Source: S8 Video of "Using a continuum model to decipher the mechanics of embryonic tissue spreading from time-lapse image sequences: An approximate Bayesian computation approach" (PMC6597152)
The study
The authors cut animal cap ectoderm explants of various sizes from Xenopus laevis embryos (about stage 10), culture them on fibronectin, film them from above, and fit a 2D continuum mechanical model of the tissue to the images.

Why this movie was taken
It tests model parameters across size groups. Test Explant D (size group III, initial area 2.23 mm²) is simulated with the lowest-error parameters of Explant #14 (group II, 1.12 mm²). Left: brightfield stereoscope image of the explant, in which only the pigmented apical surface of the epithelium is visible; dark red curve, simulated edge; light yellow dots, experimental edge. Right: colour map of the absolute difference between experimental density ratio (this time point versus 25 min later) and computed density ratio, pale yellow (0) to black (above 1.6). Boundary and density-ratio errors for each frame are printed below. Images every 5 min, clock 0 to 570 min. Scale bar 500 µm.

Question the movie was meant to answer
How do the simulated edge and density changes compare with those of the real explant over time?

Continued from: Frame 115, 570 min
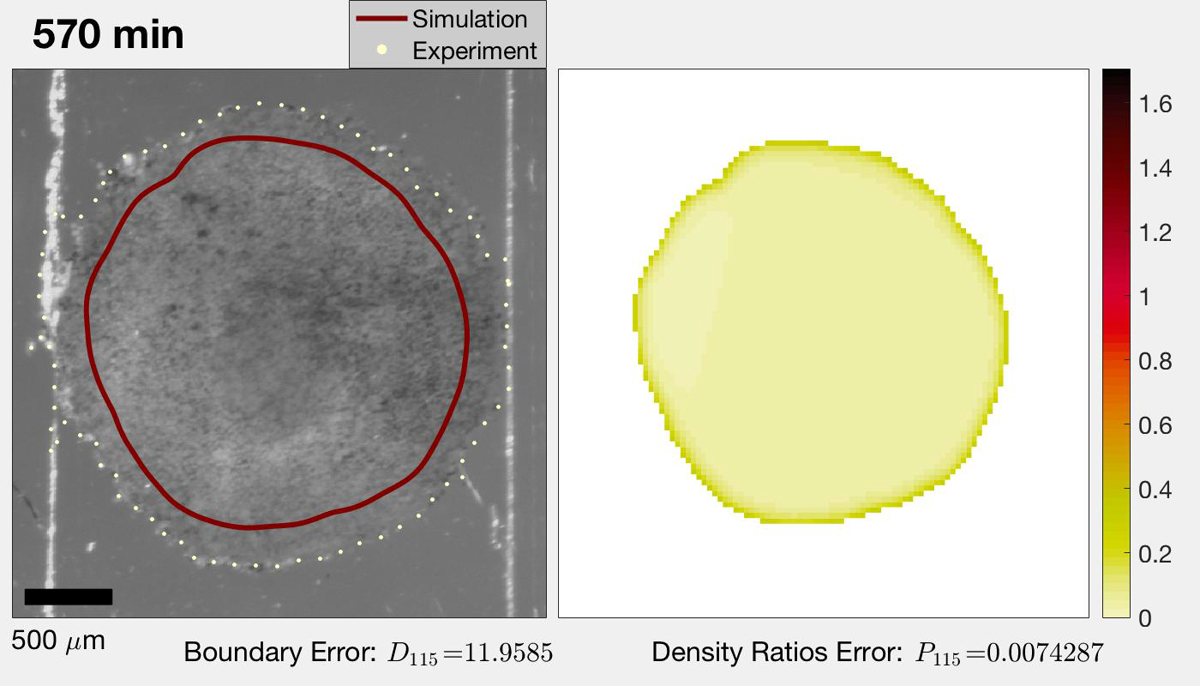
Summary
The explant spreads because marginal cells, known from other work to grip fibronectin through integrins and extend lamellipodia, pull on a sheet held together by cell-cell adhesion, while tissue elasticity and substrate attachment resist. Hidden deep-cell intercalation, required for expansion in epiboly (PMC4865533), may add area. Neither lamellipodia nor intercalation is resolved here.

At 0 min the explant is compact, about 1.65 mm across and densely pigmented. It spreads from the outset, its mean edge advancing about 0.7 µm per min, and its middle stretches at once. By 150 min the flank that began with a pale rim leads, and the indentations are filling in. By 225 min all sides are advancing, and by 300 min the slowest margin matches the early leader. From about 300 min a ragged fringe forms and surrounds most of the sheet by 440 min; the middle now stretches by about 4.5% in area per 25 min, against about 3% around 200 min. Pigment pales throughout, and the dark central patch becomes diffuse, consistent with apical stretching. At 570 min the explant is about 2.6 mm across, roughly 2.4 times its starting area, with free margins still advancing at about 1 µm per min.

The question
The movie answers clearly for the edge. The simulated edge spurts ahead in the first 10 min, is mixed with the real one at 150 min, then falls behind; at 570 min it lies about 200 µm inside around much of the rim, having reached roughly 1.7 times the starting area. Boundary error rises from 0.19 to 2.1 (150 min), 5.4 (440 min) and 12.0 (570 min). Faulty tracing from 300 min onwards, including near the scratches, distorts individual values, not the trend.

Density looks better predicted than it is. Error rises only from 0.0043 to 0.0074, with mismatch strongest at the rim, but each map spans only 25 min, when the real middle changes by 3 to 5%. An interior mismatch of about 0.03 to 0.05 from 245 min is therefore as large as the change itself; the simulated sheet grows by about 2% in that time. The maps also appear to cover only where the two outlines overlap, omitting the late leading margin.

A second parameter set run on this explant (S7 Video) gives nearly the same errors throughout, so the shortfall may lie in fixed parameters or a missing process rather than in borrowing from a smaller explant.

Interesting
1. The initially pale-rimmed flank leads by 150 min. Exposed deep cells there may have reached fibronectin first. The asymmetry is clear, though its cause is a guess. Labelling deep cells and imaging the underside, or exposing them on one chosen side, would test this.

2. A paler margin speckled with pigmented clumps appears from about 300 min. Front cells may be spacing out, or superficial cells may be mixing with deep cells. I am confident of the fringe, less so of its makeup. Layer-specific membrane labels and cadherin imaging could distinguish these.

3. Spreading does not slow as the sheet enlarges. The middle stretches faster from about 250 to 300 min, and the dark centre changes most, from about 2.5% to 6% per 25 min. Traction may strengthen, tissue may soften, or intercalation may relieve tension. The acceleration is well supported; the mechanism is not. Traction force microscopy, laser cuts at successive times, and cell-area and thickness measurements would help, as would blocking intercalation.

